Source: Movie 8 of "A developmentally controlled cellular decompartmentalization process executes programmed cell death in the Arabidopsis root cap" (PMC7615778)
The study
The authors film lateral root cap (LRC) cells of living Arabidopsis thaliana seedlings as they die, using fluorescent markers for different cell compartments, in wild type and in the smb-3 mutant. smb-3 lacks SOMBRERO, a transcription factor that controls root cap maturation and cell death.

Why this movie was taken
It is the mutant part of the plasma membrane analysis. A root tip of a 5-day-old smb-3 seedling carries pH3.3::NLS-tdTOMATO (nuclear marker, magenta; loss from the nucleus is used to report nuclear envelope breakdown) and pH3.3::CPK17-mTFP1 (plasma membrane marker, with the fluorescent part on the cytosolic side; it appears in a blue-green-yellow scale, apparently intensity, but the colour key is not stated). Single panel, maximal Z-projection of confocal slices, registered to compensate for root growth. The printed clock runs from 00:00:00 to 00:45:00 over 16 frames, so about 3 min apart. No spatial scale is given for the movie.

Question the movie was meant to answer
When an smb-3 LRC cell dies, does the distribution of the plasma membrane marker change, and how does any change relate in time to the nuclear marker?

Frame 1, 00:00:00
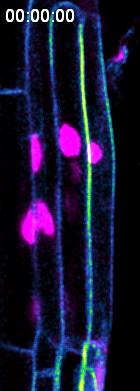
The lateral root cap is a sheath of living cells around the Arabidopsis root tip that is continually renewed and lost. In wild type, SOMBRERO equips maturing cells with a death and corpse-clearance programme, executed near the start of the elongation zone. In smb-3, earlier work shows that this preparation fails: root cap cells survive longer, enter the elongation zone, then die abnormally and leave uncleared corpses (PMC11556792). The long, narrow cells at the root surface here fit that history.

The experiment asks what happens to the plasma membrane in such a death. CPK17, a calcium-dependent kinase, carries mTFP1 on the membrane's cytosolic face, so its redistribution would report lost anchoring or a disturbed membrane; NLS-tdTOMATO stays nuclear only while the envelope holds and import works.

At the start, the long outer cells look alive and compartmentalised. Their nuclei retain tdTOMATO, and CPK17 follows thin, continuous cell borders with little signal inside. It is very strong between the outermost cell and its inner neighbour, where two membranes lie too close to assign the signal to either cell. Just below the cross wall that ends the outermost cell, both markers are diffuse in a small region with a curved CPK17 line through it, possibly a dying cell or a corpse overlying the next cell.

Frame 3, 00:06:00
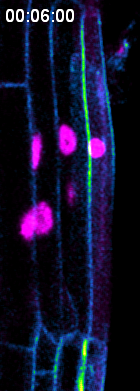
The outermost cell is losing the barrier that keeps protein in its nucleus before its membrane marker clearly comes free. A trace of tdTOMATO appears near its upper end at 3 min, and by 6 min a faint tdTOMATO signal fills its whole length and width. The nucleus is rounder but still strongly labelled, so this looks like a partial leak or failing import rather than complete envelope breakdown. The filling of the full width probably also means that the vacuole no longer excludes cytosol, although cytoplasm lining the walls could look similar in projection.

In the lower half, tdTOMATO about triples while CPK17 inside the cell does not rise, so there the leak comes first. The CPK17 haze in the upper half is weaker evidence of release: it appears equally on both sides of the shared border and ends at one domed edge, so another cell's membrane seen face-on probably causes much of it. The outer border has nearly vanished along the lower half and the shared border there has halved, while the outer border persists toward the upper end. A newly appearing nucleus in an inner cell shows that the focus has shifted, so border loss alone is not proof of membrane change.

The diffuse patch below the cross wall is fading in both markers.

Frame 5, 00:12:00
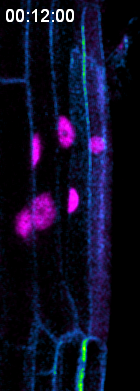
CPK17 is now accumulating inside the outermost cell while its nucleus begins to fail. From 9 to 12 min a lengthwise CPK17 band strengthens and a fainter CPK17 haze rises in the lower half, where tdTOMATO had already spread. tdTOMATO is concentrated in the same band as well as filling the width. A soluble protein sharing the band points to a strand of cytoplasm receiving freed kinase more than to bare collapsed membrane, although folded membrane may be included. The nucleus stays bright at 9 min and is dimmer but clearly outlined at 12 min, so CPK17 release starts before the main nuclear loss and after the first leak.

The outer border is disappearing too, though it is still distinct at the upper end of the cell. The shared border keeps weakening, while the strong border below the cross wall dims only slightly, so focus alone is an unlikely explanation.

The newly sharp crescent nucleus lies in the same strip as the large nucleus beside the dying one, with no cross wall between them. It therefore probably belongs to a second cell at another depth, whose domed end crosses the dying cell.

The cell below the cross wall has a dark interior and continuous borders, weakening my suggestion of a death there. Its end looks more domed as the haze clears, which a change of focus could explain.

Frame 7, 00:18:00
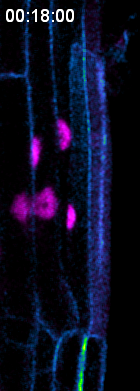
The outermost cell loses its nuclear compartment. Its nucleus is still outlined by tdTOMATO at 12 min; by 15 min only a smear marks its site, and by 18 min a bare trace remains. This fits nuclear envelope breakdown, but a loss spread over at least two intervals is gradual. In the wild-type movie of the same analysis, CPK17 floods the cytoplasm in one frame and the nucleus is gone by the next, 3 min later. The nucleus leaving focus is less likely here, because neighbouring nuclei stay visible.

CPK17 keeps redistributing: the haze in the lower half and the internal strand both strengthen by 18 min. tdTOMATO is concentrated in that strand too while also reaching both side walls, which again fits condensed cytoplasm holding freed kinase. At the upper end, the outer CPK17 border fades almost completely over these 6 min, so membrane labelling is lost there as the nucleus empties. The continuous line left on the inner side may be largely the neighbour's membrane.

The large nucleus beside the dying one stays compact, so the inner neighbour looks alive. The crescent nucleus moves toward the lower cross wall without leaking. The domed CPK17 edge now crosses the shared border clearly and belongs to an overlapping cell, probably the one with the crescent nucleus.

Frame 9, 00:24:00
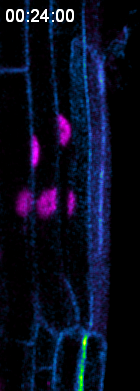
The dying cell has passed nuclear breakdown, but its contents are still concentrated along one strand. No nucleus has reappeared, which further weakens the idea that it merely left focus. CPK17 in the strand is strongest at 21 min and weaker in the middle of the cell by 24 min. It still fades into haze toward the lower end, where the haze stops increasing. The membrane marker has not returned to an even outline in the 9 min since the nucleus was reduced to a smear.

tdTOMATO fills the cell's width and is also denser in the strand, so the strand is probably the dying cell's own condensed cytoplasm, not only a view of another cell's membrane. The protein is not rapidly lost: either some membrane barrier persists or the wall traps it. Slow clearance would fit smb-3.

The crescent nucleus of the overlapping cell moves back up by 21 min, so its descent was probably ordinary nuclear movement. It is dimmer and slimmer at 24 min, but without clear tdTOMATO spread around it, a change in focus or orientation is likelier than leakage. The large nucleus beside the corpse remains compact, so the inner neighbour is unaffected.

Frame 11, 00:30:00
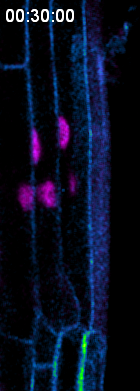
The dying cell's contents even out, or appear to. By 27 min the strand has faded along most of its length; by 30 min only a short upper stretch remains, and an almost even CPK17 haze fills the cell together with the diffuse tdTOMATO. Both markers flatten together, and the haze persists as the strand goes. Freed kinase and cytosolic protein have therefore probably mixed through the cell rather than been destroyed. In wild type, such an even fill follows vacuolar collapse.

Focus is an alternative, because several structures return at the same time: haze and a curved line reappear in the cell below the cross wall, as at the start, the shared border brightens and the crescent nucleus dims. The strand may have partly left the imaged slices. Both proteins still stop at the cell's edges, where the outer side has no distinct membrane line, so general clearance is not evident.

The shared border stays sharp beside this haze, supporting its assignment to the living inner neighbour, whose large nucleus remains compact. No tdTOMATO spreads around the dimmed crescent nucleus, so a second death is not indicated.

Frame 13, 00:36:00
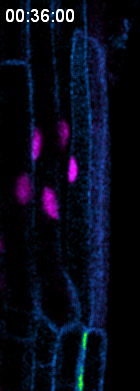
The dying cell shows no recovery. Its nucleus has not reformed, and diffuse tdTOMATO still fills it, though more faintly, 18 min after nuclear loss. CPK17 again forms a lengthwise band inside the cell, faint at 33 min and clearer in the middle and lower parts by 36 min. A dead cell is unlikely to rebuild this structure, so I probably overread the strand's fading as mixing: some condensed cytoplasm or membrane had likely left the imaged slices. CPK17 thus seems partly retained in the remnant and partly diffuse.

A focal shift is supported by the dimming of other inner borders and by the cell below, whose haze clears to a dark interior. The large nucleus of the inner neighbour also dims while the crescent nucleus brightens and stays compact, so the crescent's earlier dimming was not leakage. The overlapping cell's outline sharpens, and the crescent nucleus lies just inside its inner edge, which supports their belonging together. As this outline reaches the dying cell's outer side, the band and edge signal can no longer be assigned solely to the corpse.

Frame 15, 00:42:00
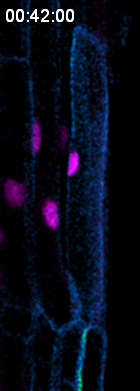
A second living cell, at a different depth from the corpse and its inner neighbour, now dominates the projection. The CPK17 line between corpse and neighbour fades at 39 min and is gone along most of its length by 42 min. The large nucleus that marked the neighbour dims with it, while one domed outline sharpens around the bright crescent nucleus and reaches the root surface. Plant cells do not fuse across a wall this way; the overlapping cell has come into focus as the slices containing the corpse and its neighbour drift out.

This cell is not visibly expanding into the space of the corpse. Its domed end has shifted toward the older part of the root by about the same amount as a cross wall in an inner file, so it is being carried along by root growth.

The crescent nucleus stays bright and compact, so the overlapping cell looks alive. Diffuse tdTOMATO persists weakly, mainly along the outer strip, and its fading cannot be read as clearance when the neighbour's nucleus fades too. My 36 min reading of the CPK17 band as retained corpse material is weakened, since some may be this cell's outer membrane.

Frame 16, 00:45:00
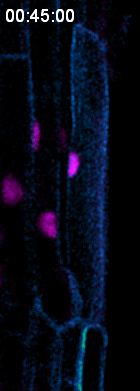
The death is essentially over, and the final 3 min add little. No nucleus has reformed 30 min after its tdTOMATO was reduced to a smear, and weak diffuse tdTOMATO persists along the outer strip, so the corpse has not visibly been cleared. The overlapping cell still looks alive, with a bright, compact nucleus against its inner wall. The upper end of its CPK17 outline looks like an angular, oblique end wall, as expected of a wall-bounded cell coming into focus.

A curved CPK17 outline lies around a dark space at the lower end of the inner cells, where part of it has been visible since the early frames, while a nearby nucleus sits lower and looks broader. With no tdTOMATO leakage, this is probably a rounded cell end lying more fully in the slices rather than another death.

Overall, tdTOMATO leaks through the cell first, CPK17 release begins while the nucleus is still outlined, and both nuclear loss and CPK17 release then continue gradually to about 18 to 21 min. Overlap limits interpretation of the late CPK17 pattern.

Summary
Lateral root cap cells ensheath the growing root tip and are continually renewed. In wild type, SOMBRERO prepares them for orderly death and corpse clearance; in smb-3, earlier work shows delayed, abnormal death with persistent corpses (PMC11556792). Here one long outermost cell dies. At 0 min its nucleus holds tdTOMATO and CPK17 follows its borders. A trace of tdTOMATO appears outside the nucleus at 3 min and fills the cell by 6 min. From 9 min CPK17 gathers in a lengthwise internal band that also contains concentrated tdTOMATO, probably condensed cytoplasm. The nucleus dims by 12 min, is a smear at 15 min and a bare trace at 18 min. CPK17 inside the cell increases until about 21 min. The strand fades by 30 min and partly reappears by 36 min, probably through focus changes. Diffuse tdTOMATO persists weakly to 45 min, so clearance is not evident. The inner neighbour keeps a compact nucleus while in focus; late in the movie a different living cell, overlapping both, comes into focus.

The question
The movie answers partly. CPK17 does change distribution, from borders to an internal strand and diffuse haze. Faint tdTOMATO leakage comes first: by 6 min it fills the lower half of the cell, where internal CPK17 has not yet risen. In that region roughly half of the CPK17 rise occurs by 12 min, while the nucleus is still outlined, and the rest accompanies or follows nuclear loss, ending near 21 min. At the upper end, clear of the overlapping cell, the outer CPK17 border fades mainly from 12 to 18 min, together with the nucleus. So CPK17 release begins before nuclear envelope breakdown is complete but finishes only after it. In the wild-type counterpart, CPK17 floods the cytoplasm within one 3 min interval and fills the cell evenly in the next frame, so the smb-3 change is slower and less synchronous. The movie cannot exclude some membrane collapse alongside release, early border loss is partly confounded by focus, and this is one cell. After 30 min, focus drift and the overlapping cell make the pattern unreliable.

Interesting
First, nuclear loss has two phases: a faint leak from 3 min, then a decline from about 12 to 18 min. Failing import or small envelope openings might precede rupture. I am moderately confident of the sequence, not the cause. Faster imaging with an envelope marker and nuclear reporters of different sizes would test it.

Second, CPK17 and tdTOMATO concentrate in the same strand from 9 to 24 min. A soluble protein there suggests condensed cytoplasm that receives freed kinase, rather than membrane alone. Confidence is moderate. An integral membrane marker beside CPK17, with a free cytosolic protein and full stacks, would separate release from collapse.

Third, tdTOMATO fills the cell's full width by 6 min, while the nucleus still holds most of its label. In the wild-type movie, the cytoplasm still surrounds a dark central space when CPK17 comes free, and even filling follows. The vacuole may therefore fail early relative to the nucleus in smb-3. Confidence is low, because wall-lining cytoplasm can mimic filling in a projection. A tonoplast marker with NLS-tdTOMATO in both genotypes would test it.

